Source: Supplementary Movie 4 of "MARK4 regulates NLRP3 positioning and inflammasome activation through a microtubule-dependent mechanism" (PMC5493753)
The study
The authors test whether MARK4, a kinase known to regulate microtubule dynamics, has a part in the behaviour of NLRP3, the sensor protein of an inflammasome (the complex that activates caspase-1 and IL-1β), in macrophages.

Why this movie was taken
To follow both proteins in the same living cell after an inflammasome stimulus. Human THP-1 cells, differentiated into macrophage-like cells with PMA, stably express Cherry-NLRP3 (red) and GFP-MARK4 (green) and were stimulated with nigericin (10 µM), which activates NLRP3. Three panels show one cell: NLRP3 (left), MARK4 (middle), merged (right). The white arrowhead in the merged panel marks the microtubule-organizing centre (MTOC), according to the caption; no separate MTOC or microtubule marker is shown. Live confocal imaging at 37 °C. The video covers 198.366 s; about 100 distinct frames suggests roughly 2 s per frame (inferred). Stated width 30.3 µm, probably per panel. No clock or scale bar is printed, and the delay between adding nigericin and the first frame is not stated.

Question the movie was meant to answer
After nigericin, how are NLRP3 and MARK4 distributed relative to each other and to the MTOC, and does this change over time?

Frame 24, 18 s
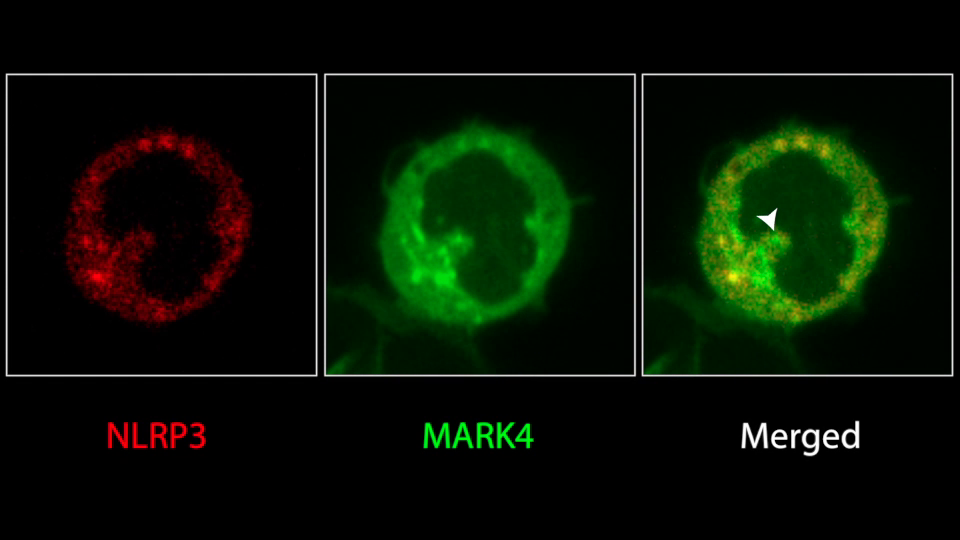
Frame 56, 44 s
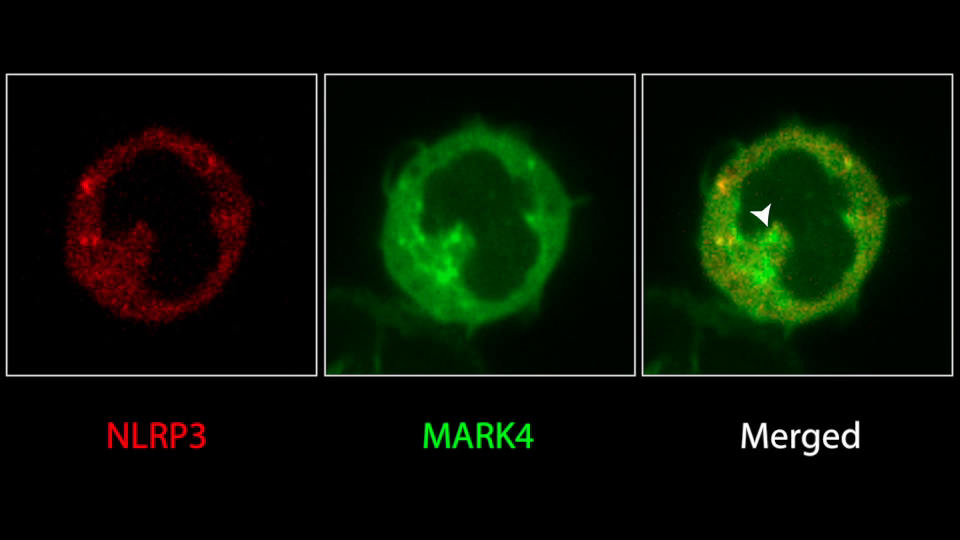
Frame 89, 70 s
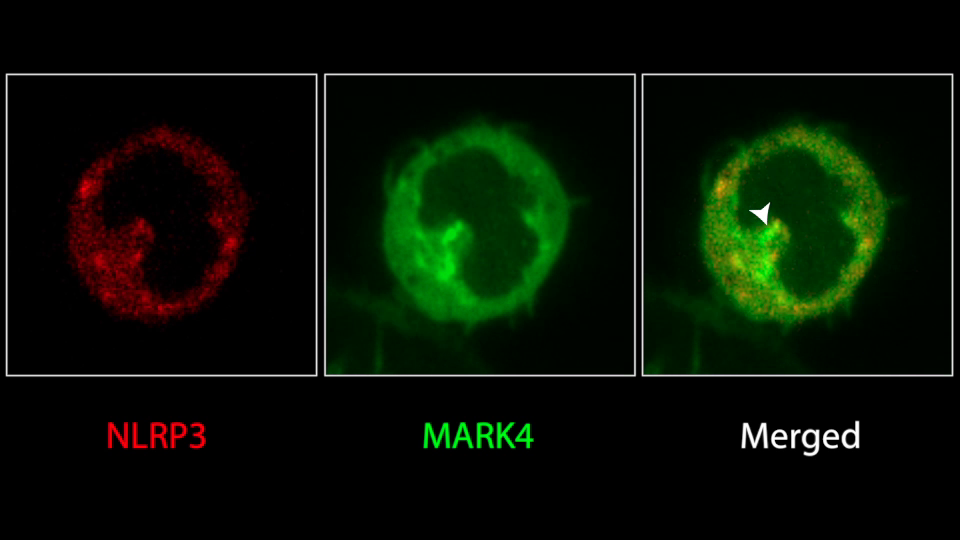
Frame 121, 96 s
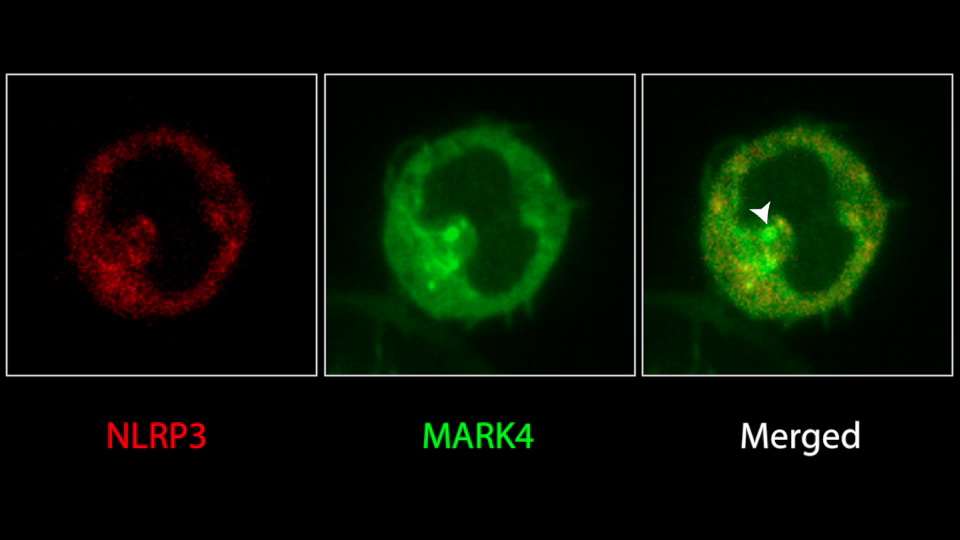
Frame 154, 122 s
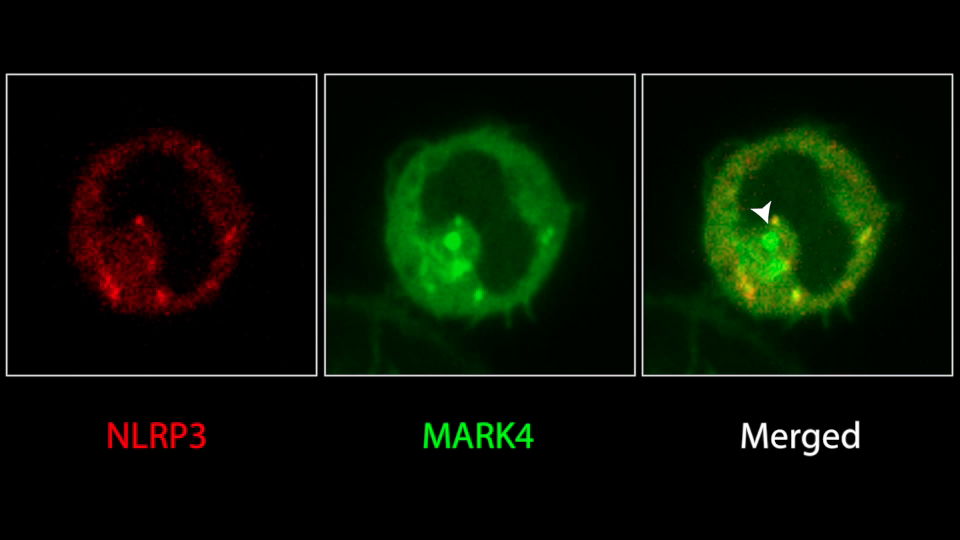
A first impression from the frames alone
MARK4 builds a compact round body at the MTOC that NLRP3 does not enter. In the frames, MARK4 starts as one weak patch among several. It becomes an elongated structure by about 70 s, a compact body by 96-102 s, and a round body about 2 µm across that stays to the end. The notes put it at about 1.4 rising to 2.3 times cytoplasm, partly saturated. No NLRP3 focus matches it at any sampled time, even though NLRP3 is rich around it. If MARK4 simply tethered NLRP3 at the MTOC, the strongest MARK4 site should also gather NLRP3. Inference: MARK4 here may be a separate centrosomal or pericentriolar pool, a condensate or a membrane cluster. It could reorganise microtubules without binding NLRP3 locally, or NLRP3 may arrive only later. The body looks large for a centrosome alone, though blur and saturation enlarge it. It could also be coming into focus.

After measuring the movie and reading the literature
MARK4 gathers beside the nucleus without concentrating NLRP3
In one filmed macrophage treated with nigericin, the kinase MARK4 brightens over about three minutes into a round body about 2 µm wide at the presumed microtubule centre, while NLRP3 there stays at the level of the surrounding cytoplasm, neither concentrated nor shut out.

This concerns one cell and one plane. The movie has no MTOC marker, z-stack or unstimulated control, so recruitment, identity and cause cannot be tested.

In this THP-1 macrophage given nigericin, GFP-MARK4 near the nuclear indentation starts as several small patches. One, below the authors' arrowhead, elongates by about 64 s, compacts by 96 s and is nearly round from about 127 s, apparent diameter 1.8-1.9 µm. Green is clipped near 220, so size is inflated and late contrast is a lower limit.

The first reader's claim that NLRP3 does not enter is not what the pixels show. After 96 s Cherry-NLRP3 inside the body equals the shell: 1.01, range 0.98-1.06. It exceeds 1.3 in 1 of 51 frames and falls below 0.8 in 1 of 51. A 10% deficit would have been outside the range. NLRP3 is simply not concentrated. The null is meaningful: a matching measure finds red enrichment above 1.3 in 34 of 46 peripheral MARK4 tracks, and in 10 of 10 bright ones.

Two results narrow this. At 20-50 s NLRP3 was modestly enriched at the patch (1.34; 6 of 14 frames above 1.3), and later an NLRP3 focus sat 1.1-1.6 µm away before fading. And other perinuclear MARK4 tracks are often not enriched either (5 of 12 above 1.3), so the body may not be special.

Recruitment of MARK4 is less secure. The nuclear section shrinks about 30%, the cell section about 16% and edge sharpness about 24%. Most body growth precedes most of those changes and short-term increments barely correlate, which favours some real accumulation, but a single plane cannot settle it. The body could be centrosome, membrane cluster, aggregate or condensate.

No other movie repeats the experiment. In Movie 6, 1 of 2 MARK4 bodies in one HEK293T cell lacks NLRP3. Fig. 4d shows NLRP3 puncta around the MTOC at 2 h, whereas Fig. 5a shows both proteins at gamma-tubulin at 1.5 h.

The paper plots MARK4 accumulation from this very cell (Fig. 4c) and says the proteins move together to the MTOC, as in its model. It does not plot NLRP3 at the site. The nearest other paper opened, PMC10636019, finds ASC specks near but not on the MTOC. What is left as new is a one-cell measurement that qualifies 'moving together to MTOC' for these three minutes without contradicting later co-localisation. An unsaturated fast z-stack with a pericentrin marker and an unstimulated control would decide it.

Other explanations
1. Focus/shape change brings an existing MARK4 body into the plane. For: edge sharpness falls 24%, nuclear section shrinks about 30%, early intranuclear features vanish, area levels correlate at -0.85. Against: most growth (to about 2 µm² by 68 s) precedes most nuclear shrinkage (96.5 µm² at 68 s) and blurring; 20 s increments correlate weakly (0.27). About 40% as main cause.
2. True exclusion of NLRP3. Against: core/shell 1.01; a 10% deficit would be outside the range. Out-of-focus light or exactly compensating bleed-through could still hide it. About 7%.
Identity of the body (not exclusive of 1; no marker tests any of these):
3. Overexpressed GFP-MARK4 aggregate, aggresome or condensate. For: round, doxycycline-driven expression system; hexanediol-sensitive MARK4 puncta in HeLa. About 20%.
4. Membrane cluster (endosome/TGN). For: patches were elongated first; nigericin reshapes these membranes. About 15%.
5. NLRP3 arrives later, as fixed cells at 1.5 h suggest. Not testable here.
6. Nothing special about this site: perinuclear MARK4 patches in general carry little NLRP3 (5 of 12 tracks above 1.3). Not excluded.

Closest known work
Nearest: PMC5493753 (source, opened): same cell, MARK4 accumulation plotted. Left as new: NLRP3 measured in the body, in 1 cell.
PMC10636019 (opened, passages): ASC/caspase-1 puncta do not colocalise with gamma-tubulin, pericentrin or ninein in iBMDMs; in THP-1 one quarter lie within 2 µm of the MTOC. Same: inflammasome protein near but not on the MTOC. Differs: no early MARK4/NLRP3 time-lapse in the passages read.
PMC11310477 (opened, passages): in its nigericin-treated cells the centrosome is not the main ASC speck site; pericentrin falls from 15 min. No MARK4 imaging in the passages read.
PMC13226650 (opened, passages): NLRP3 specks both MTOC-proximal and distal. No MARK4 imaging in the passages read.
PMC13543120 (opened, passages): MARK4 in stress granules and hexanediol-sensitive puncta; other cells and stress.
PMC8907152 (opened, passages): review repeating MARK4 in NLRP3-to-centrosome transport.
PMC4519063 (opened, abstract): MARK4 depletion alters OFD1 at centriolar satellites.
Trinczek 2004 (MARK4 at centrosomes): title seen in a reference list, not opened.

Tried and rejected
NLRP3 exclusion: rejected (core/shell 1.01, range 0.98-1.06; 10% deficit detectable). Bleed-through as source of red: red does not rise as the green body grows, exact compensation not excluded. Channel misregistration: median offset 1 px or less at 114 bright puncta. Red detection too weak: rejected, 10 of 10 bright peripheral tracks are red-enriched. Focus as sole cause: tested by edge sharpness and nuclear area; neither proved nor excluded, and it came out partly against recruitment. Movie 5 radial profile: red highest at centre (127), but the centre was set from the red signal in a projection, so not used. Spliced frames: only regular duplication.

